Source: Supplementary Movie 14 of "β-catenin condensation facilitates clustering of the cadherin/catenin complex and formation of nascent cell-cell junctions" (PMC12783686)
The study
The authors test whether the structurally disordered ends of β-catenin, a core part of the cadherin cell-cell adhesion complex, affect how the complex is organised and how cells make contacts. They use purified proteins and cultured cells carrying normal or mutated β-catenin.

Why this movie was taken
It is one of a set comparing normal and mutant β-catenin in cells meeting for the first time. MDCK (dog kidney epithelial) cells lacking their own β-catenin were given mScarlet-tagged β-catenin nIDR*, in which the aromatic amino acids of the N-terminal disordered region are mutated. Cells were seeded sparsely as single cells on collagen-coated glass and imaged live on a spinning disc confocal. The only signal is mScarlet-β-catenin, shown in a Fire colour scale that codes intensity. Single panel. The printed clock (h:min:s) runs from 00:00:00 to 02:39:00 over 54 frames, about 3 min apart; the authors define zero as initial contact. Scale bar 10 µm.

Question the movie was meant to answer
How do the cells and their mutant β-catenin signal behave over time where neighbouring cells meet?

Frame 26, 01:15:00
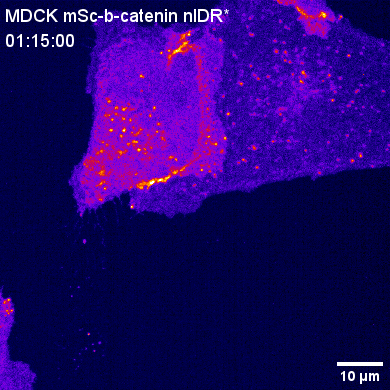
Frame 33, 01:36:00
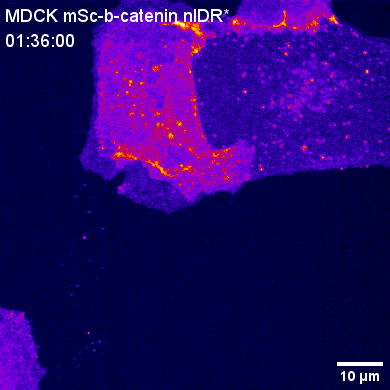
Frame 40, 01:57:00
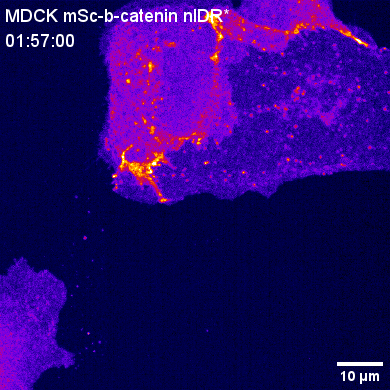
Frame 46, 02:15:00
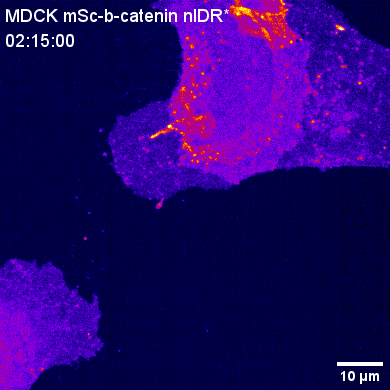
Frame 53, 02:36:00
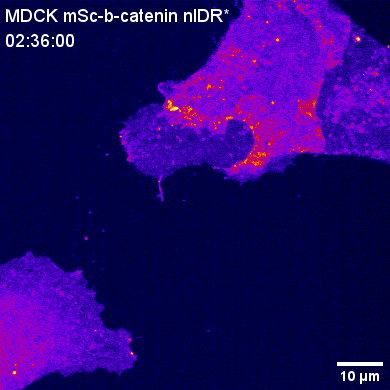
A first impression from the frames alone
Two junctions sharing one cell sharpen into lines and then lose them in the same few minutes. Seen: between 1:42 and 1:51 the compact-cell contact narrows into a bright band while the upper-neighbour contact becomes an almost straight line. By 1:57 both have changed: the compact cell's lower band has collapsed into a branched cluster, its side band has weakened under a re-advancing lamella, and the upper neighbour's lamella has pushed past its bent line. Inference: a shared event in the broad cell, such as a rise and fall of cortical actomyosin tension, could draw both junctions tight and then release them. Line loss would then be a cell-wide mechanical episode and not only local failure of mutant complexes. It is one coincidence in one cell, and the contacts may also be linked where the three cells converge.

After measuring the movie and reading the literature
Two neighbouring junctions briefly sharpen, then loosen, together
In one mutant kidney cell, contacts with two neighbours sharpened together and loosened three minutes apart; the loosening goes with the neighbours' thin edges spreading over the cell again, while what sharpened the contacts remains unknown.

A broad MDCK cell with nIDR* β-catenin touches a compact cell on its left and another cell above. The first reader saw both contacts become lines and then lose them, and suggested one tension pulse in the broad cell. No force, myosin or actin signal was recorded and there is one episode, so cause cannot be tested here.

The observation holds, with two corrections. The upper contact deviates from a straight line by 0.56-0.75 µm in frames 32-35, by 0.16-0.19 µm in frames 37-39 and by 0.73 µm in frame 40; its peak brightness hardly changes, so it bends rather than fades. The side contact's contrast rises from 29 to 48 in frame 36, peaks at 72 in frame 38 and falls to 27 by frame 40, but it does not measurably straighten. Onset is shared; release is 3 min apart. Fixed remnants stay sharp, so focus is not the cause.

The tension reading is not supported. During sharpening the broad cell's free lower edge did not draw in; nearest the contact it advanced 5 µm, elsewhere it moved under 1 µm. That weakens the idea without excluding contraction against fixed adhesions.

The release has a better account. From frame 36 to 42 the neighbours' lamellae spread over the broad cell, the upper overlap growing from 0.9 to 6.7 µm, and contrast falls with it (r=-0.94 upper, -0.89 side), though contrast and overlap are partly linked by construction. Before frame 36 the relation is weak (r=-0.30, -0.44): the overlap was already small and the side front nearly still when the lines appeared. What started the sharpening is therefore unexplained.

Other movies limit the claim. In wild-type Movie 15 one cell's two contacts sharpen around frames 13-14, then one loses its line while the other strengthens. In cIDR* Movie 12 three contacts are straight at frame 45, then one weakens while another strengthens. Joint release was seen in 0 of 2 measured movies, so chance remains plausible.

The paper scores contacts singly and labels this movie a failure to linearise; Supplementary Fig. 6 shows linear nIDR* junctions in monolayers after 24 h. The brief linear phase is not mentioned. The nearest work I opened describes oscillating lamellipodia at endothelial junctions, and transient linear junctions with less myosin phosphorylation. What remains new is one coincidence. Many cells with two well-separated contacts, a myosin reporter and differently coloured neighbours would decide it.

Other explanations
1. Rise and fall of tension across the broad cell (about 12%). Direct test not possible (no force or myosin reporter). Indirect test came out against: its free lower edge did not draw in during sharpening. The third nearest the contact advanced 5.1 µm (38.0 to 43.1, f35-37); the other thirds changed by +0.9 and +0.6 µm. So the advance is local, and absence of retraction elsewhere does not rule out contraction at fixed adhesions. The edges nearest the contact then retreat during release, opposite to relaxation (43.1 to 39.8 by f42). For it: shared onset, which the overlap account does not explain. In HUVEC, transient linear junctions go with reduced myosin phosphorylation, so a line does not prove tension.

2. Chance overlap of two independently cycling contacts (about 27%). For: n=1; joint release 0 of 2 in measured movies. In Wt Movie 15 one contact falls (contrast 110 at f15 to 39 at f20) while the other climbs (90 to 158). In Movie 12 the lower contact falls 147 to 59 (f46-49) while the right rises 90 to 160. Against: one-frame agreement here; joint sharpening in Movie 12 (three contacts straight at f45, RMS 0.19, 0.14, 0.33 µm) and Movie 15 (f13-14).

3. Focus, drift, bleaching or display (about 1%): fixed remnants stay sharp.

4. Mutant-specific complex failure: cannot be tested; a Wt contact also loses its line (1 movie).

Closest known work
Nearest, opened: PMC6119192, zebrafish endothelial junction-based lamellipodia oscillate from junctions, median duration 6 min, with a new junction at the front. Same: minutes-scale junction lamellae. Differs: endothelial, in vivo, not two junctions of one cell compared. What is left as new: only the near-simultaneous switch of two contacts of one epithelial cell, n=1.

PMC7815704 (passages opened): review; interrupted or linear VE-cadherin alternates with overlapping lamellipodial plaques, controlled by local cadherin level. Differs: endothelial, local (1-5 µm).

PMC13137838 (passages opened): reversible VE-cadherin linearisation with less phosphorylated myosin, then large lamellipodia, under shear. Same order of states; different trigger.

PMC4775222 (passages opened): fly interfaces elongate in pulses linked to contraction of surrounding cells. Differs in tissue, period (126 s) and measure.

PMC8784505 and PMC5738342: search abstracts only; MDCK cryptic lamellipodia and polarised junction lamellipodia.

PMC12783686: the source, passages and figures opened.

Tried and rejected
Focus or stage drift: rejected with fixed remnants. Broad-cell contraction: no free-edge retraction during sharpening; one third advanced, the rest nearly still. My own earlier reading that lamella withdrawal explains sharpening: not supported in f31-36 (r=-0.30, -0.44) and dropped; kept for release only. Circular-shift test: too few frames to be proof. First upper-front measure was capped at y=44 and unusable, redone. First ridge script failed. Traces known to fail: side contact from f43; Movie 15 right contact before f13 and main contact partly at f20-23; Movie 12 left contact after f47.

